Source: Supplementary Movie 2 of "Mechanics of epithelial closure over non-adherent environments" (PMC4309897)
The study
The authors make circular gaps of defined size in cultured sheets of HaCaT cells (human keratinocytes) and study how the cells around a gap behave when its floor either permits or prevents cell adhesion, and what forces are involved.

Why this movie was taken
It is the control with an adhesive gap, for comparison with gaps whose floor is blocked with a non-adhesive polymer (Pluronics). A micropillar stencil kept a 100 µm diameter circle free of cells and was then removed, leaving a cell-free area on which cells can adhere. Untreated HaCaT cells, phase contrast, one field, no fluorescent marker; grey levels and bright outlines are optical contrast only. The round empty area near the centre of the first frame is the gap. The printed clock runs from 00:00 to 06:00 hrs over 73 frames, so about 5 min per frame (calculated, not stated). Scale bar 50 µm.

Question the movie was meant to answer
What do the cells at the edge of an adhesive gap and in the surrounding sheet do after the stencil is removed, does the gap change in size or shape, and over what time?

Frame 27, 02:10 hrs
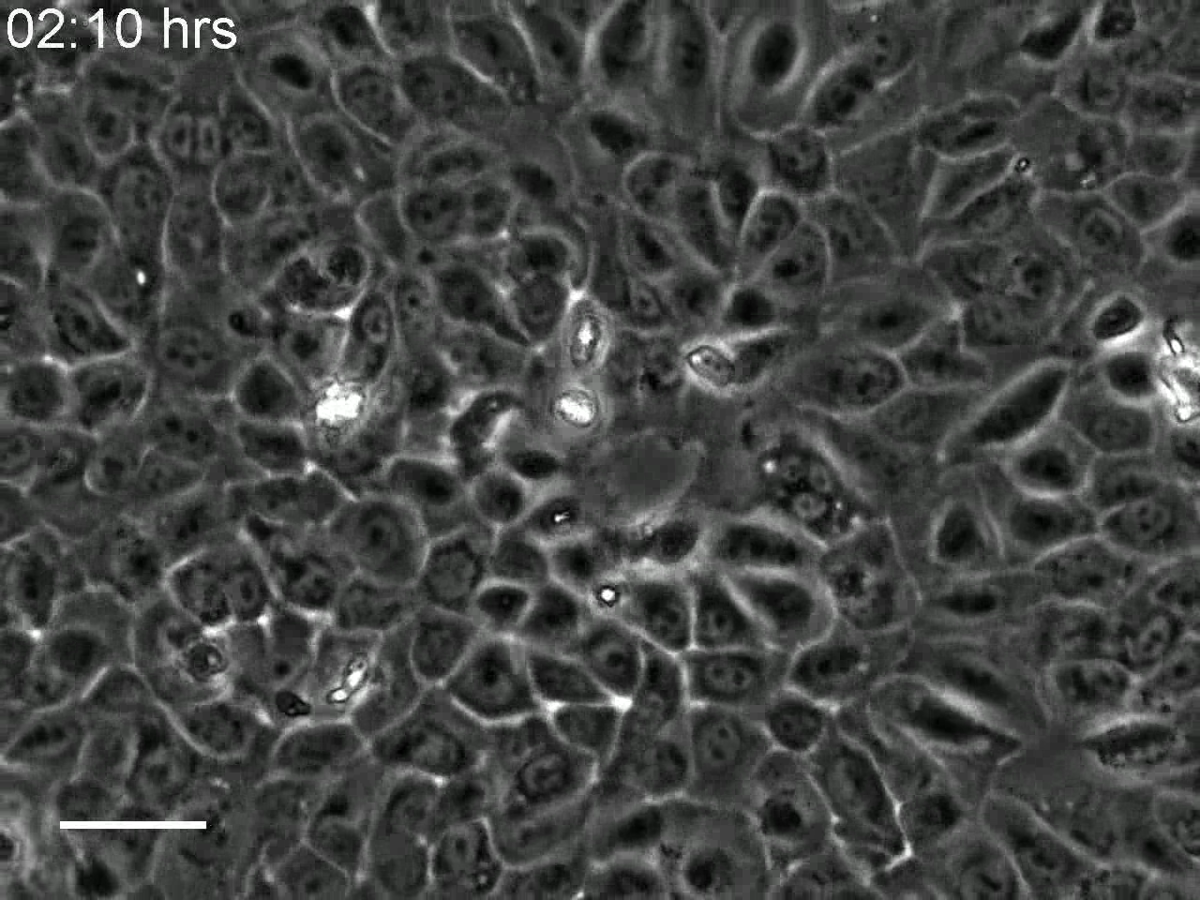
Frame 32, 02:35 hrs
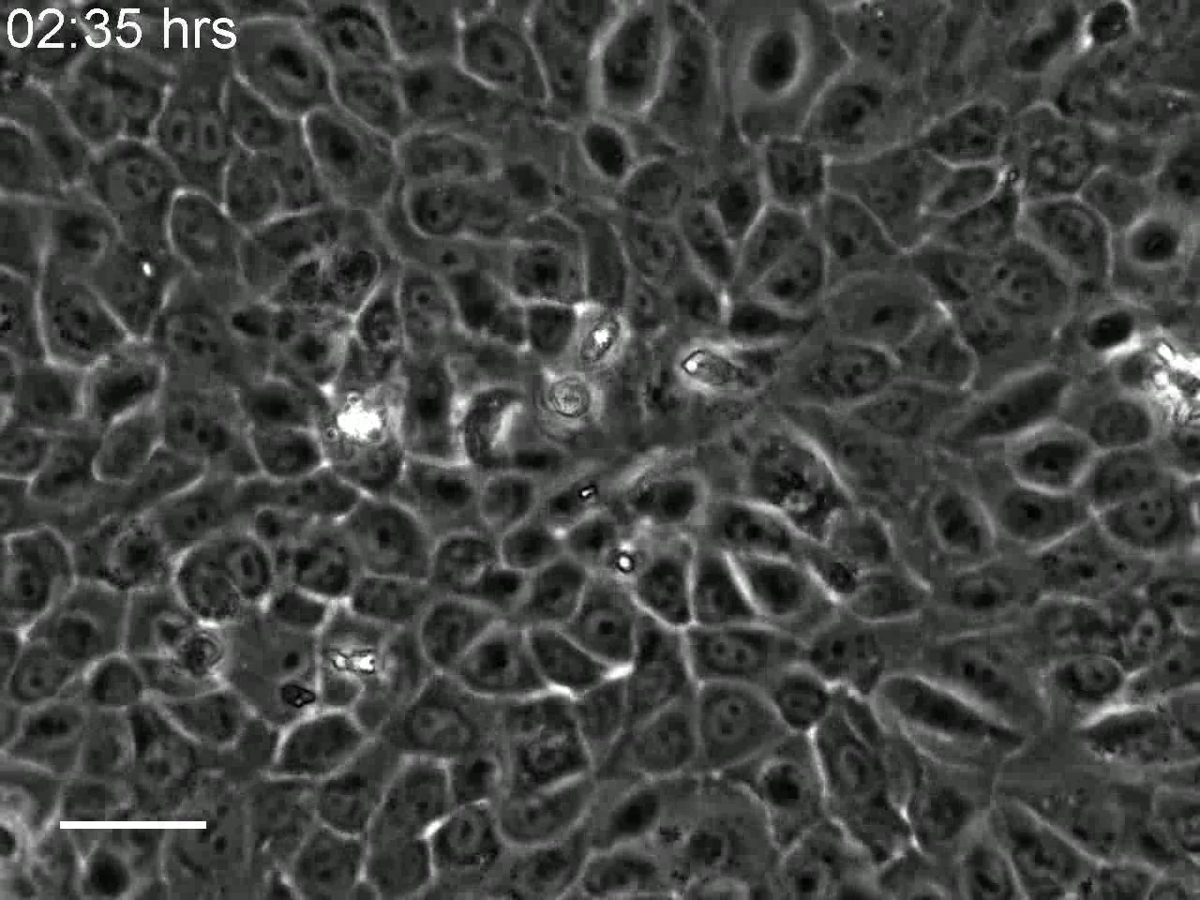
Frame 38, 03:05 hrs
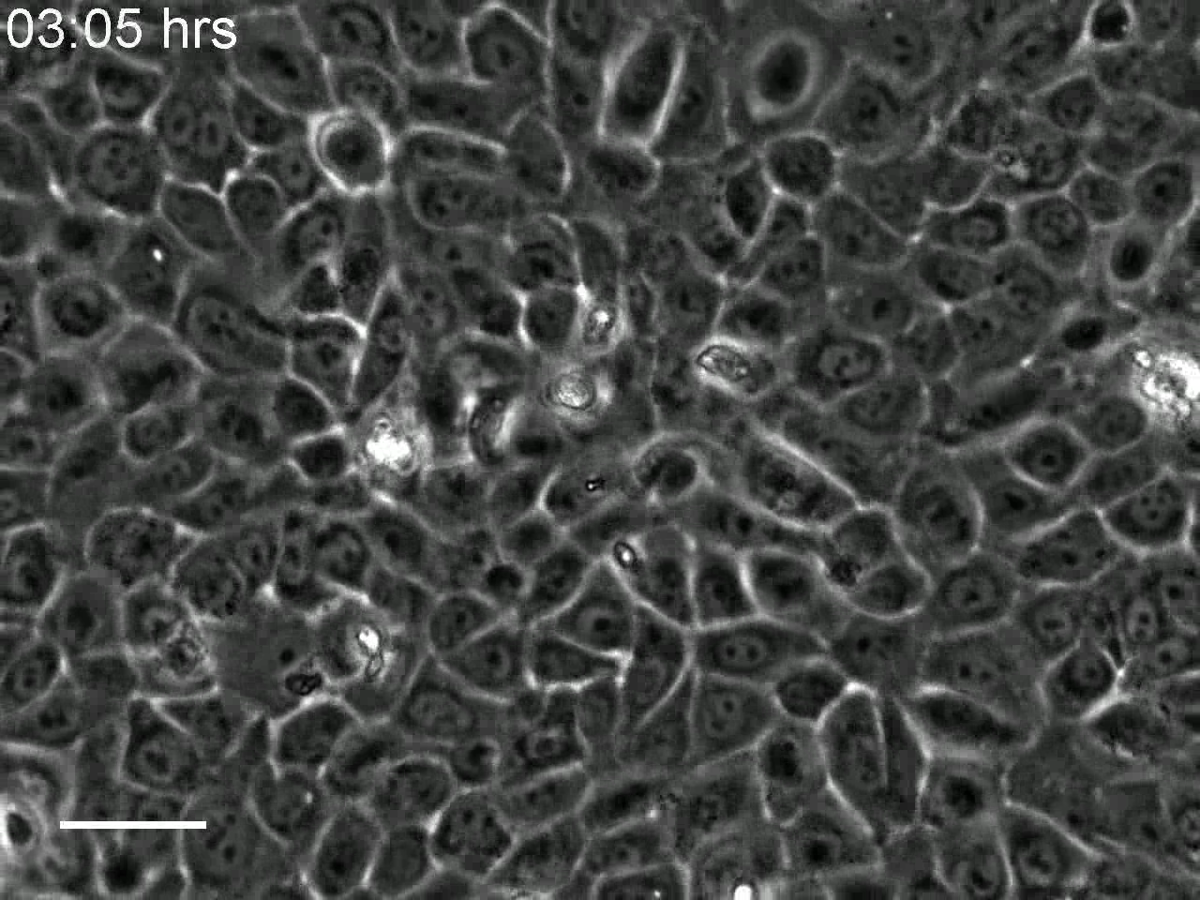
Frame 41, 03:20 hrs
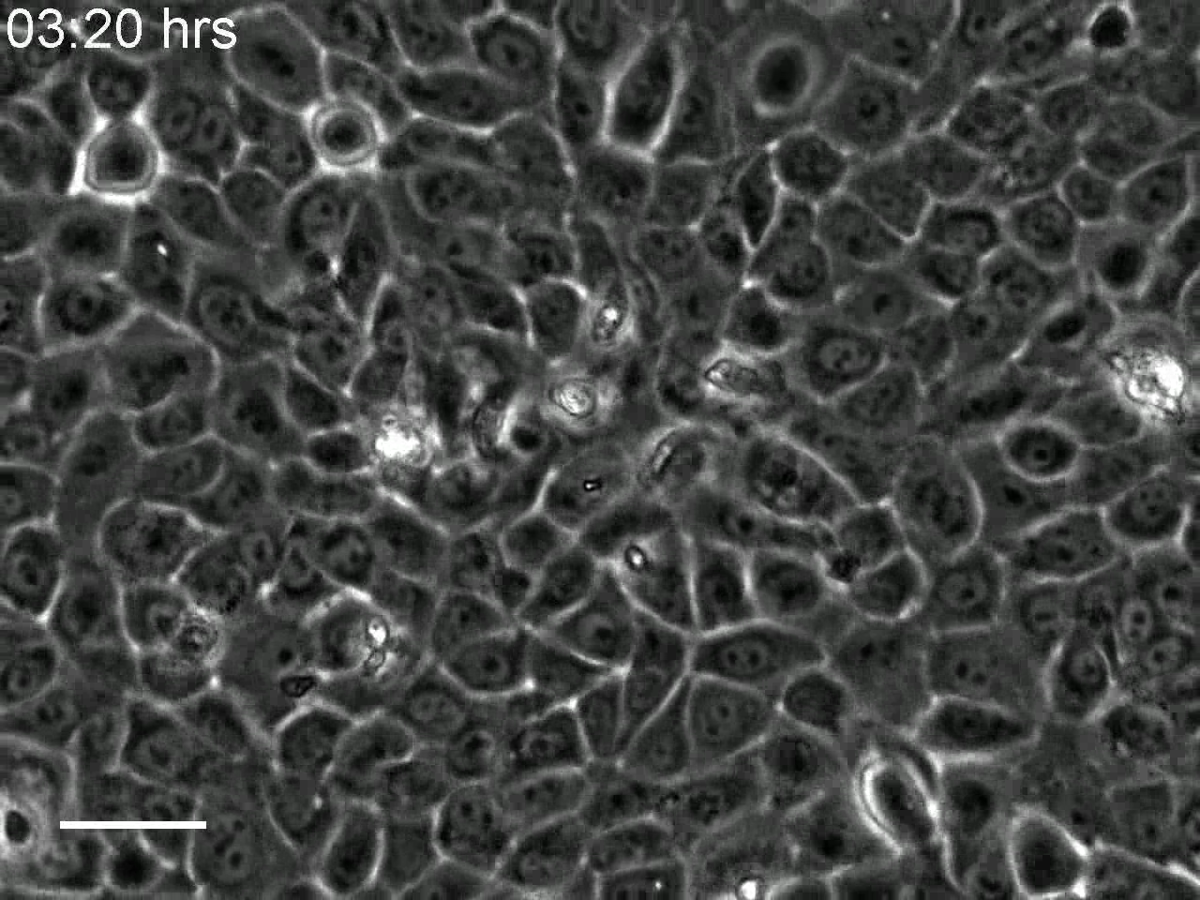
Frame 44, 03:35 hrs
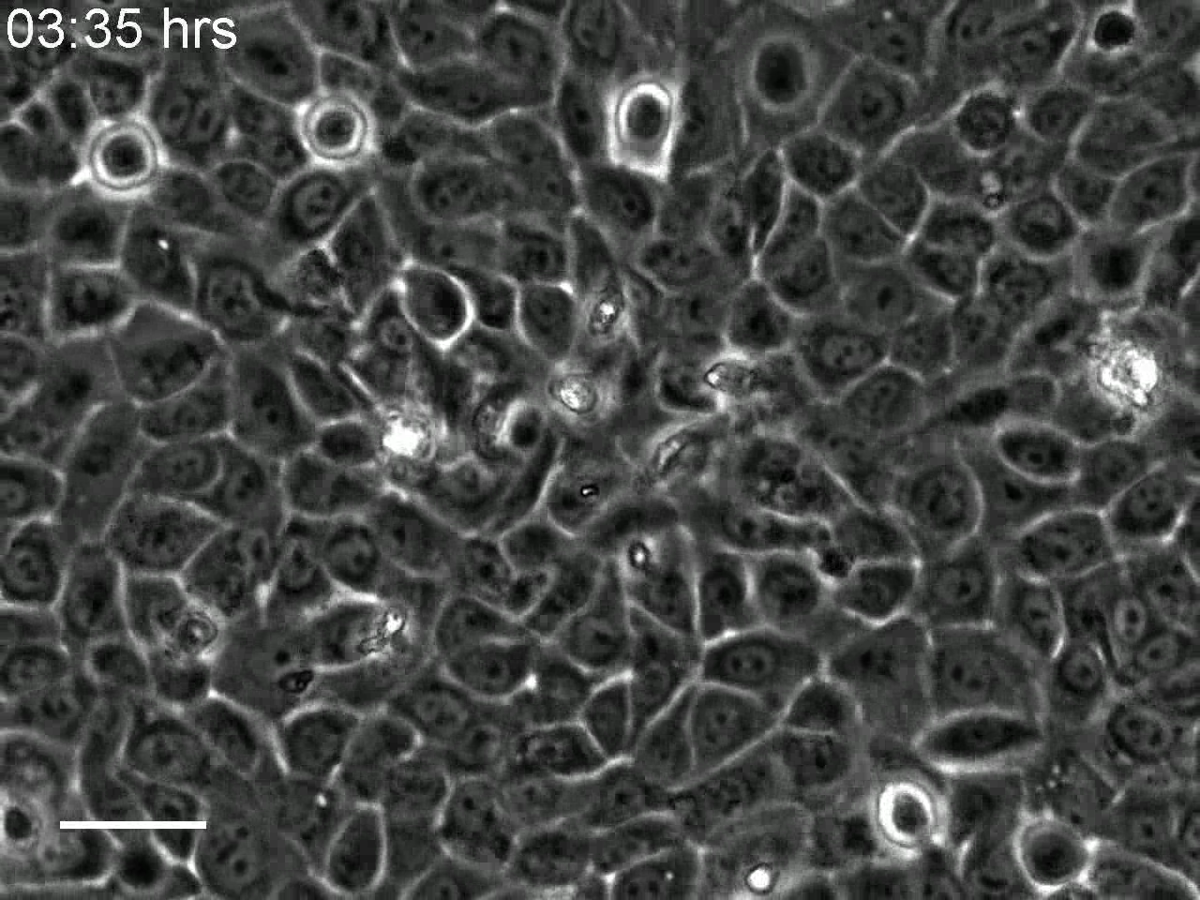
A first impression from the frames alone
The left side of the sheet is compressed by closure, then re-expands about two hours later. Seen: two lasting landmarks lie roughly 75-80 µm apart around 02:10. They approach to roughly 55-60 µm by 03:55, then separate to about 75 µm by 05:15-05:25 and about 70 µm at 06:00 (estimates from the contact sheets). The notes treat motion as spent by 03:35 and miss this outward return. Inference: closure may store compression in the follower rows, which is relaxed later by elastic recovery, by cells spreading, or by the teardrop division that adds two flat daughters nearby. If real, a healed adhesive gap has a slow recoil phase that outlasts closure.

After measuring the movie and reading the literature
Cells beside a healed gap partly move back
In one movie, after skin cells closed a small gap, cells on its upper-left side kept moving toward the closed spot for over an hour and then moved about 10 µm back, but most of the sheet did not, so a general elastic rebound is not supported.

What is missing comes first: this is one gap, with no ungapped sheet, no second adhesive gap and no force data, so the cause of the motion cannot be tested here. The one test of a general recoil that could be run went against it.

The first reader saw two bright bodies left of a healed gap approach and then separate. That is real. They were 76 µm apart at frame 26, 58.5 µm at 03:55, 76 µm at 05:25 and 71 µm near the end. They did not merely roll on the sheet. Optical flow gives nearly the same motion, and of the border and nuclear points at upper left, 9 of 9 moved 6-27 µm toward the former gap and 9 of 9 then moved 5-13 µm back. At lower left 6 of 6 moved in, but only 1 of 6 came back. The return is local.

The timing differs from the first reading. The hole is undetected by frame 28, and most of the convergence follows. Averaged over directions, inward motion starts at the rim and peaks about 134 µm away in frames 31-36, when the centre has almost stopped. This is uneven: the late inward motion exceeds the earlier in 4 of 8 outer sectors, and on the right the fastest flow is at the field edge, perhaps unrelated to the gap. Delayed backward recruitment is known for advancing fronts (PMC5990758).

Stored compression is poorly supported as the cause of the return. Tissue that moved in furthest should come back most, yet later displacement is unrelated to earlier displacement over the field (r = -0.09; 25% of nulls as negative). A brief outward shift appears in 7 of 8 sectors of each inner ring by frame 54, the best hint of relaxation, but by frame 66 only 11 of 24 sector-rings are net outward and 4 of 24 by more than 5 µm. Outward flow is stronger about a point to the lower left than about the gap. Random segments do the same about as often as the opposite, 2.5% against 2.2%, though in-then-out is favoured 50-100 µm from the gap, 4.5% against 1.1%.

The proposed division comes too late: the reversal starts at frames 46-48, the division is at about 61. A pull from the upper left or beyond the field is not excluded.

The paper gives only gap perimeter and closure time for this control; traces end at closure and its pictures at 2.5 h. The five other movies viewed cannot test a return. I judge it a real, one-sided return after late follower motion, a new case of known sheet mechanics.

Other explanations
1. Closure stores elastic compression that recoils, about 15-20%. For: left and far-right sectors go in then out; the brief outward shift in 7 of 8 inner sectors; segments 50-100 µm from the gap show shrink-then-stretch in 4.5% against 1.1% for the reverse (overlapping segments, not independent). Field-wide r falls to -0.19 for 32-43 against 43-72, not tested against the null. Against: the field-wide null result; 11 of 24 only; 1 of 6 lower-left points return; late outward flow is stronger about (480,560) at 4.7 µm/h than about (600,470) beside the gap centre at 3.1 or less.
2. Spontaneous oscillation or travelling velocity wave with reversal, not specific to a gap: about 15% as sole cause, overlapping the best explanation. Six hours are too short to show a period.
3. Pull from the upper left or beyond the field, about 15%. For: leftward velocity is largest at x 135-195, not near A; two upper-left mitoses finish around frames 48-52. Not excluded.
4. The teardrop division pushes A, about 3%. Against: A reverses from frames 46-48; that cell rounds at about 54 and divides at about 61, when A had already gone back about 9 of 12 µm. It could add a little after 61.
5. Bodies rolling, or drift: rejected.

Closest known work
PMC5990758 (opened): in monolayers migrating into free space, velocity waves start at the front and travel backwards; in the moving frame they appear as periodic velocity reversal, and followers respond to the front cell with delay. It cites Serra-Picamal 2012 and radial displacement modes in confluent cells in circular domains. Same: delayed backward recruitment and reversal. Differs: MDCK-type front experiments with a straight front that does not close, proliferation blocked (cell line stated from established knowledge, not checked in the passages). Left as new: only that late convergence and a partial one-sided return are seen around a closed 100 µm adhesive gap, n=1.
PMC4109844 (not opened, listing): propagating waves of coordination.
PMC7075903 (not opened, listing): swirl-like correlated motion in confluent epithelia.
PMC13404738 (not opened, listing): tissue-wide extension-contraction in millimetre gap closure.
A paper on sustained oscillations of epithelial sheets including HaCaT is recalled from memory only; the search in a check did not return it.

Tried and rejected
Rolling or sliding of bright bodies: rejected by flow and by 9 of 9 upper-left points. Drift and splicing: rejected. Division as trigger: rejected on timing. Field-wide elastic recoil: within null. Random segments of the same length: shrink then stretch by 15% each in 2.5%, the reverse in 2.2%, so the A-B pair is an extreme case picked for being striking. Correlation of consecutive Eulerian windows is only weakly negative late on (-0.03 to -0.23), so there is no strong sheet-wide reversal. A first block-matching PIV run gave no output and was replaced by TV-L1 flow.

